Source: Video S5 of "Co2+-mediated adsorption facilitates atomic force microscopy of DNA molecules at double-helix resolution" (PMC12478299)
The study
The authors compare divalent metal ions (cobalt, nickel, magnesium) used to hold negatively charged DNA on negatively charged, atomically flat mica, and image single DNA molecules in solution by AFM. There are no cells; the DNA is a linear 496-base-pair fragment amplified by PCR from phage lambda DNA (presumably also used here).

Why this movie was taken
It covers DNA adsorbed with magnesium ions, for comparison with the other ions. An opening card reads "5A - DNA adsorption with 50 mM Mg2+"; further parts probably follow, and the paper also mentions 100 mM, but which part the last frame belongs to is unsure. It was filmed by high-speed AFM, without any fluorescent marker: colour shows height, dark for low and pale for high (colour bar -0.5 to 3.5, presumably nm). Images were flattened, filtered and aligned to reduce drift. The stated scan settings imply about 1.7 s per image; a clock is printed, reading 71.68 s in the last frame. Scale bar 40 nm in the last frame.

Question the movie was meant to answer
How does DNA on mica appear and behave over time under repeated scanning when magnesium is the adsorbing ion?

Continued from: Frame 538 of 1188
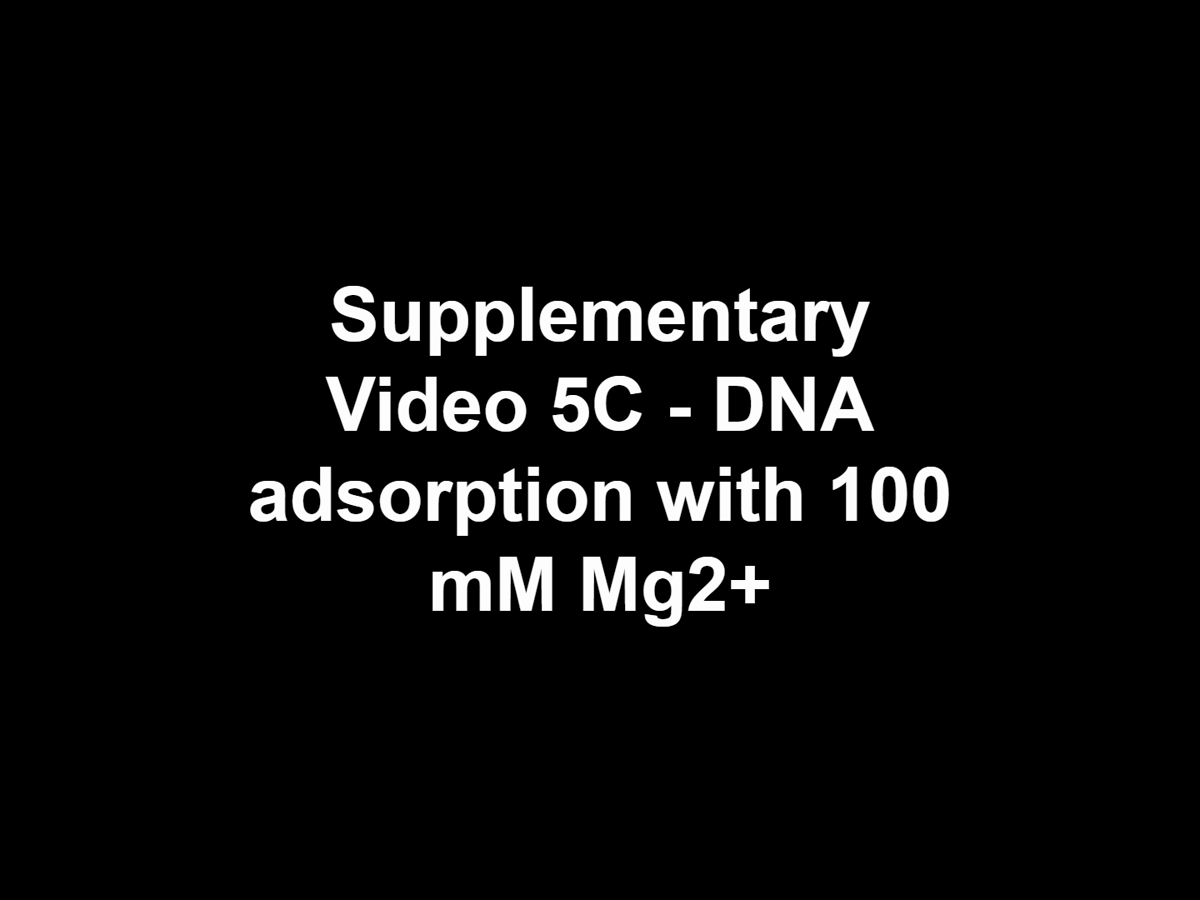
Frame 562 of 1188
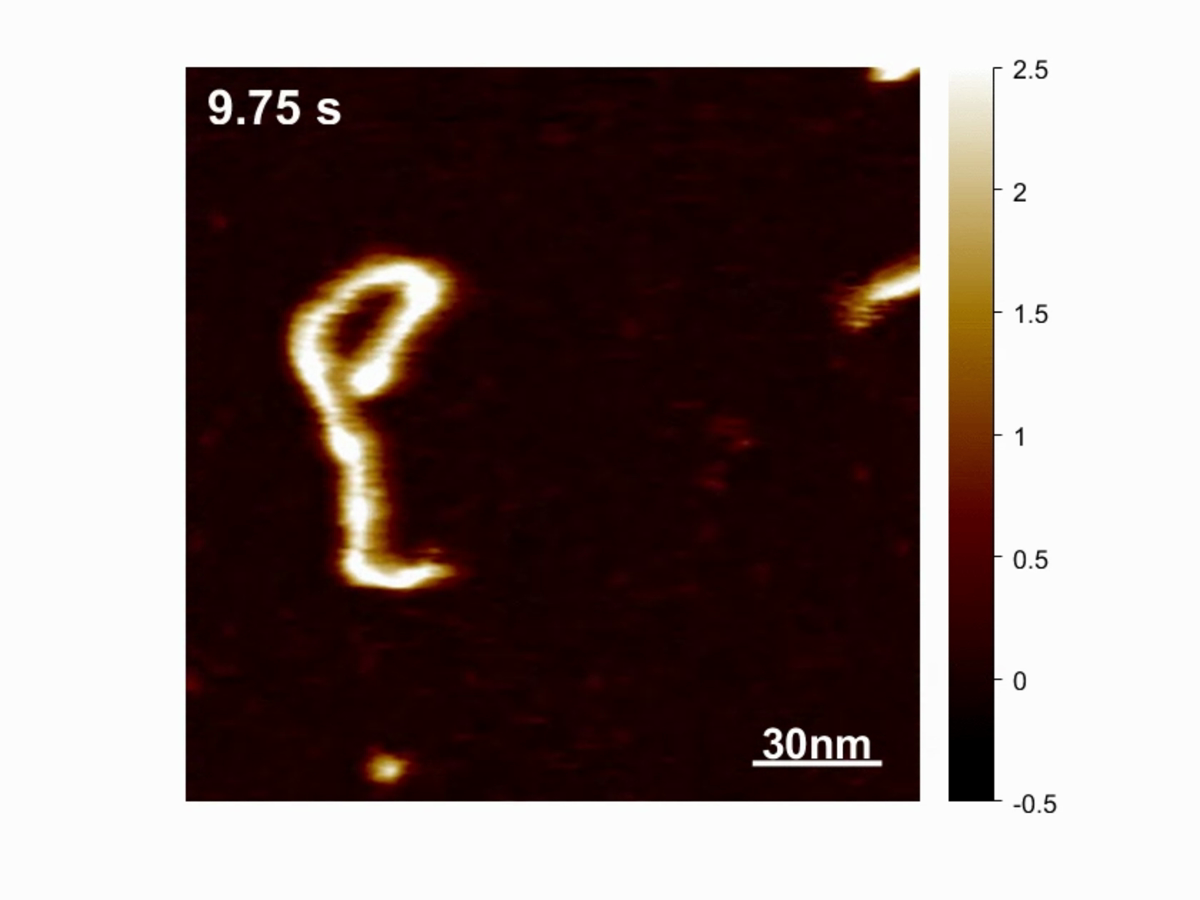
At 100 mM Mg2+ the DNA stays bound along most of its length, while its ends keep letting go and rebinding. One duplex, traced almost continuously for about 145 nm and so probably a single fragment, keeps its curl and stem in place from 2.44 to 9.75 s. The curled end first lies against the stem, breaks into streaks at 8.53 s, then sits clear of it. The curl survives this separation, so mica contacts probably hold it. Its tightest turn, about 8-10 nm in radius, would cost roughly 10 kT for smoothly bending DNA, unless the duplex is kinked.

The other end swings from a slanted tail into a sharp hook, and streaks at 8.53 s near its former position suggest it moved during the scan. A neighbouring duplex's end stays frayed. This fits more bridges holding the middle, but the clock suggests faster scans (about 1.22 s), which also reduce streaking, and one molecule over seven seconds cannot establish a concentration effect.

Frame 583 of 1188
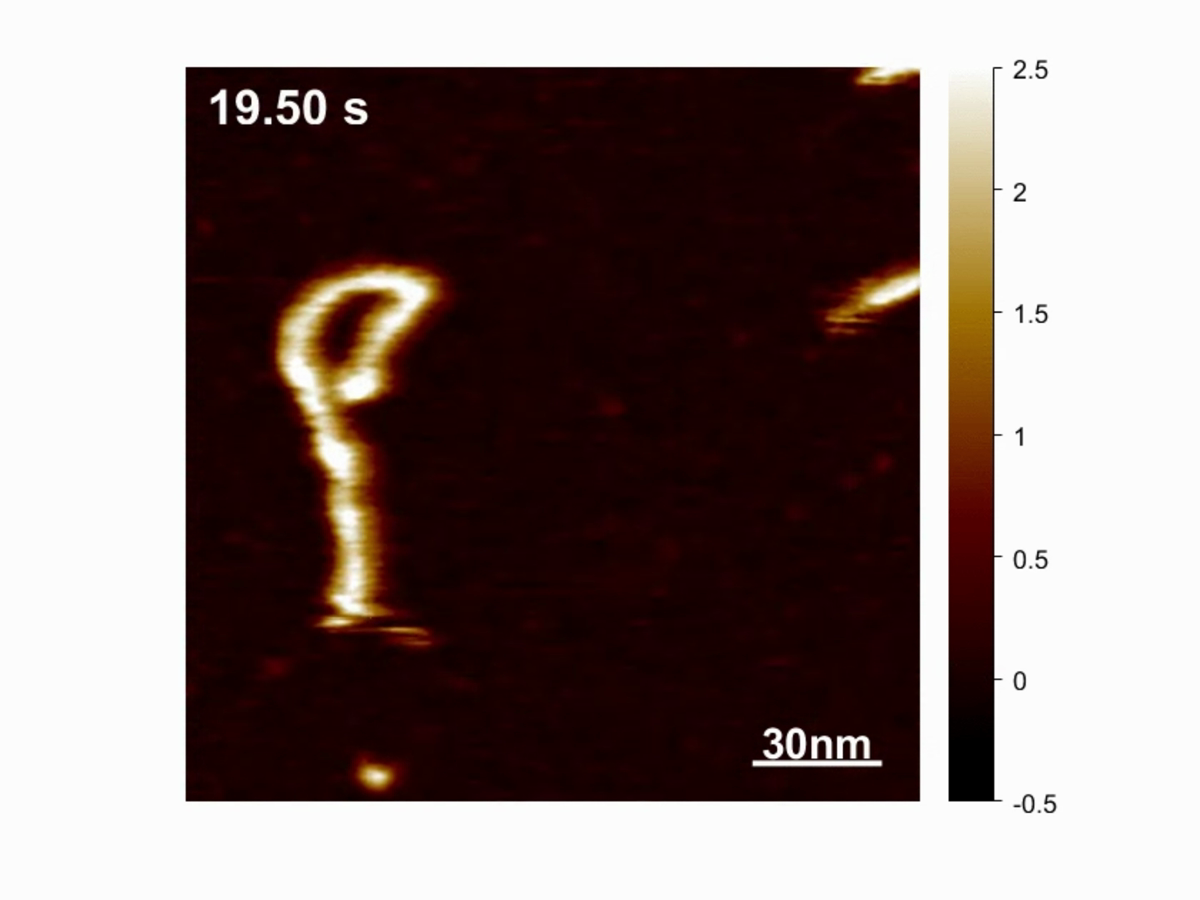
The middle of this DNA stays bound while its far end repeatedly lets go and rebinds, so at 100 mM Mg2+ release is now mainly at the tips. The sharp hook at 9.75 s is gone by 12.19 s, replaced by streaks. The end lies slanted to the other side at 17.07 s, and streaks to both sides of the stem at 19.50 s, having moved within a single scan. The hook was therefore a brief hold rather than a permanent kink.

The mobile end is about 15-25 nm, shorter than DNA's persistence length, so it probably swings stiffly about the last firm contact. That hinge shifts roughly 9 nm outward as more of the stem settles, suggesting contacts form and break one after another. An end has neighbouring contacts on only one side, which makes it easier to peel.

The curl's inner arm streaks at 12.19 s but its tip stays put, and the arm is whole by 13.41 s, supporting several mica contacts. The swings to both sides favour thermal motion, with tip pushing possible.

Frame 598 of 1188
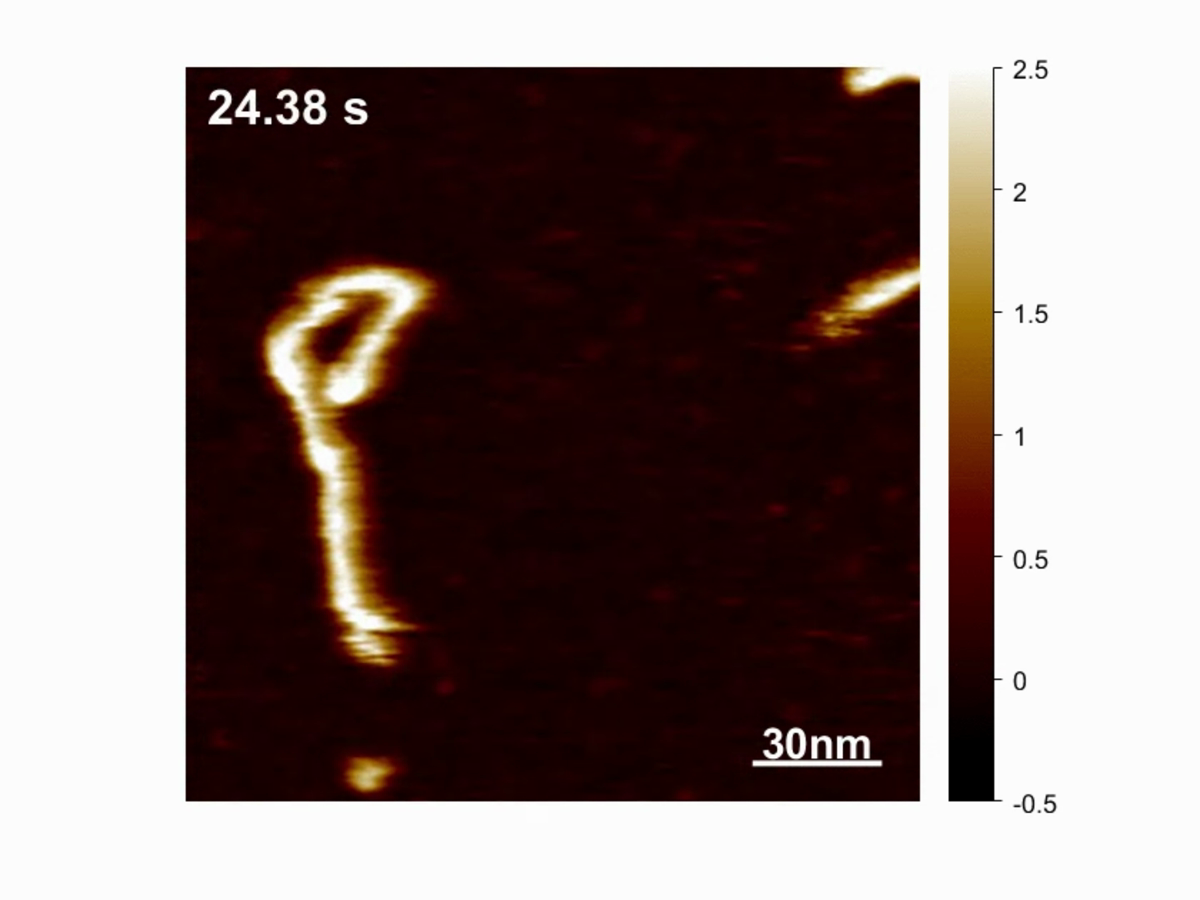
The hold at 100 mM Mg2+ loosens further up this DNA: the stem beyond the curl now bends and shifts, and not just its last 15-25 nm. At 21.94 s the lower stem bows and its end part lies 7-8 nm to one side of its 19.50 s path. At 23.16 s it breaks into an abrupt sideways step, and by 24.38 s it is nearly straight again, with its end turned the opposite way. That step falls along one scan line, so it is probably a segment that moved mid-scan rather than a kink in the duplex.

This corrects my view that release is mainly at the tips: contacts roughly 25-30 nm or more from the end also open, and the hinge moves inward as well as outward. Thermal motion is a likely cause because the stem shifts both ways, though tip pushing remains possible.

The curl keeps its closed shape, so its contacts outlast those of the stem; its small shift is partly drift. The end still flickers between scan lines, as does the neighbouring duplex's.

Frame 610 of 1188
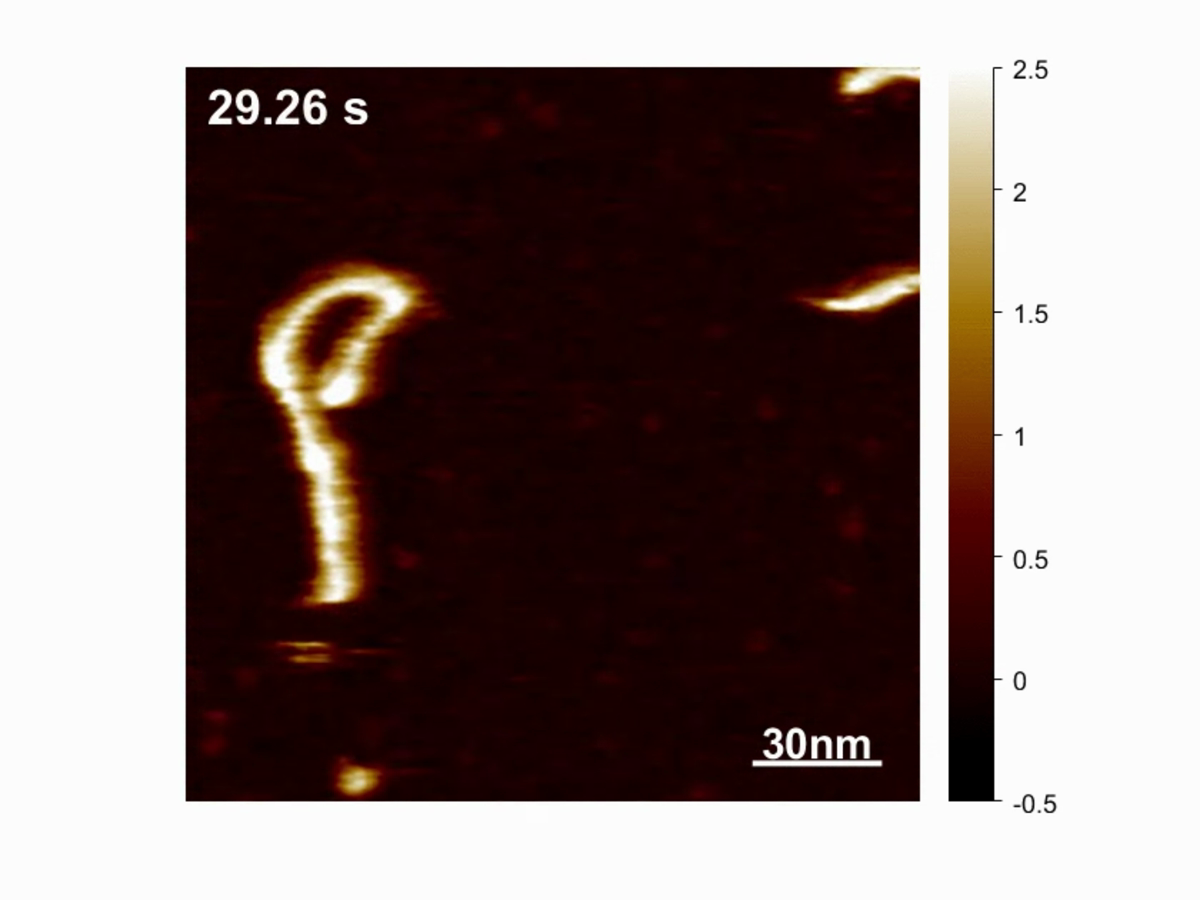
The end of this DNA settles onto the mica and then lets go again, while the neighbouring duplex's end does the reverse. After flickering at 24.38 s, the last 15-20 nm lies smooth and slanted to the same side at 26.82 and 28.04 s, so Mg2+ contacts probably held it for at least a second. By 29.26 s the stem stops abruptly near the former bend, and only streaks remain beyond a gap of about 10 nm, mostly on the other side. The end has probably lifted or swung too fast to trace, because the earlier releases were also followed by rebinding.

The neighbour's end, frayed until 28.04 s, is sharp by 29.26 s. Opposite changes in the same scan favour independent, local breaking and forming of contacts over a shared change in ions or tip force. All molecules look lower at 26.82 s, so that is an imaging effect rather than DNA flattening. The curl and the upper stem hold, so the deeper loosening of the stem seems rarer than release at the end.

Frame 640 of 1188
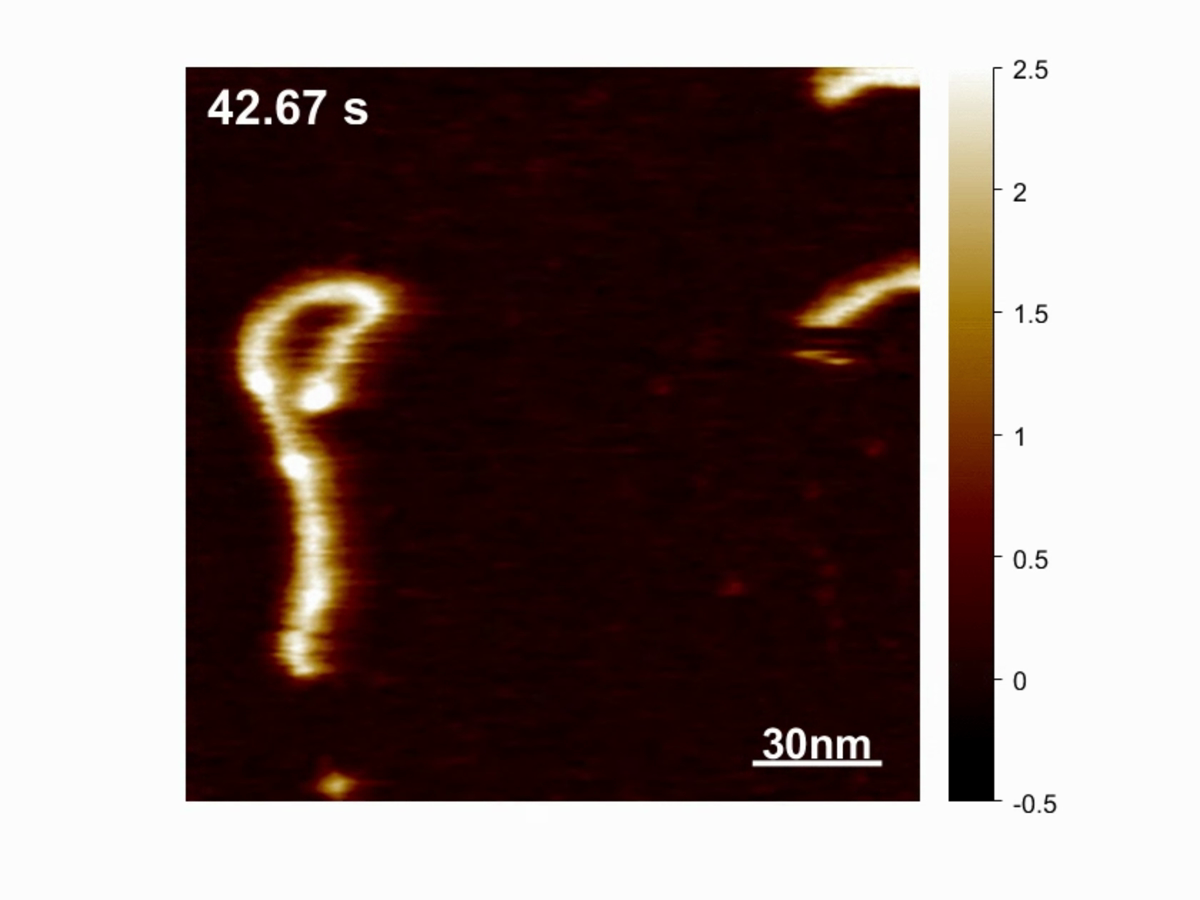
The free end of this DNA rebinds and then works through several brief holds, and the stem bends with it, so Mg2+ contacts are being exchanged over more than half the stem. The end lost at 29.26 s is back by 31.70 s, confirming release rather than cutting. The stem then lies in an S-shape at 31.70 and 34.13 s, with its outer bend about 35 nm from the end. By 36.57 s the end has turned to the opposite side, and by 40.23 s the stem is nearly straight. I called this deeper loosening rare, but it now looks recurrent.

The neighbour's end curls into a tight hook at 34.13 and 36.57 s, opens by 37.79 s and breaks into streaks at 42.67 s. So strongly bent DNA can be held for seconds, then spring open as contacts fail, although tip pushing could help form such bends. The curl stays closed, and its net shift matches the drift of the particle below. Its contacts are probably more numerous or better placed than the stem's.

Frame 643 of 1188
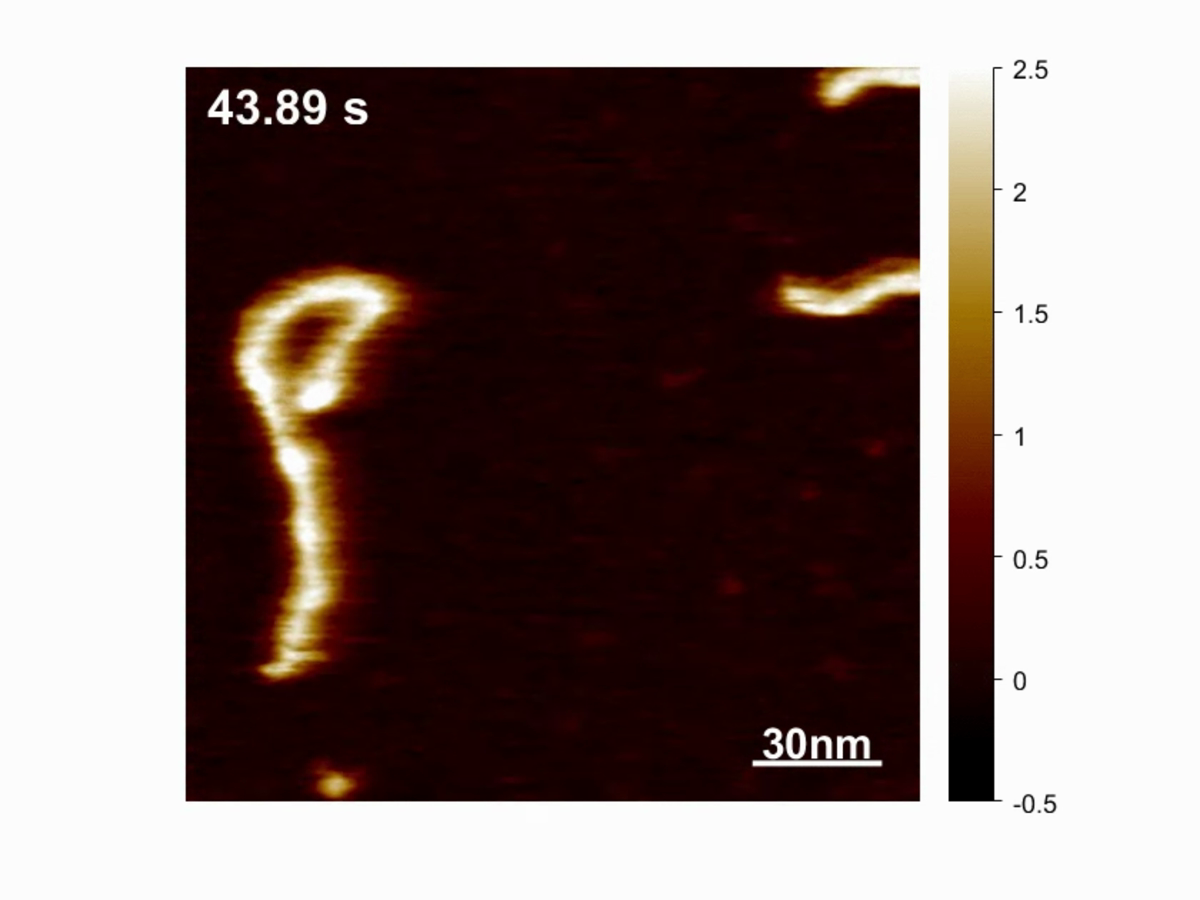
The neighbouring duplex's end rebinds within a single scan, so at 100 mM Mg2+ a released end can still find new ion contacts in about a second. It was broken into streaks at 42.67 s. By 43.89 s it is traced whole, with its last 15-20 nm swung to the other side, while the duplex farther along keeps its place. The streaks were therefore loose DNA rather than a lost or cut piece.

The new bend, about 45° over roughly 20 nm, would cost only around 1 kT. Thermal motion could therefore make it without help from the tip, unlike the tight hook seen earlier.

The curled DNA changes less. Its end turns outward by some 8 nm and is slightly streaked, so its outermost contacts are again giving way. Its stem stays nearly straight and its curl closed, so the deeper loosening is not occurring in this scan.

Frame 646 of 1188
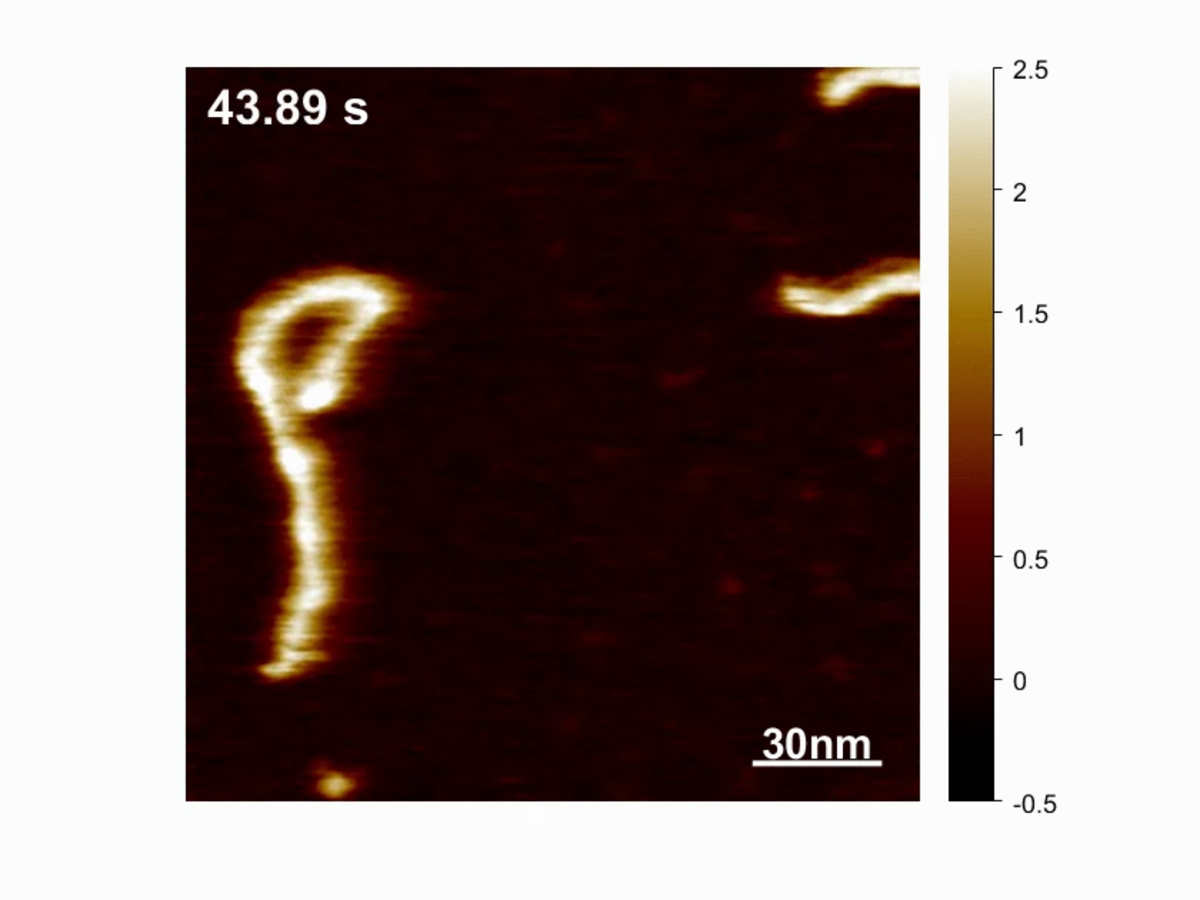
The DNA has had no new time in which to move: the clock still reads 43.89 s, and both duplexes have exactly the same outline as before, so this is the same scan held on screen. The stillness of the curl, stem and ends is therefore no evidence of firmer Mg2+ binding.

I should soften my last note on the neighbouring duplex's rebinding. Its end lies almost along the scan lines and spans only about 7% of them, so the tip crossed it in roughly 0.1 s. The smooth trace shows that the end was steady for about that long, probably on new ion contacts, but not that it stayed bound for the whole scan. If the next scan finds it in the same place, a hold of at least a second becomes likely. If it is streaked or turned again, the contact was probably briefer.

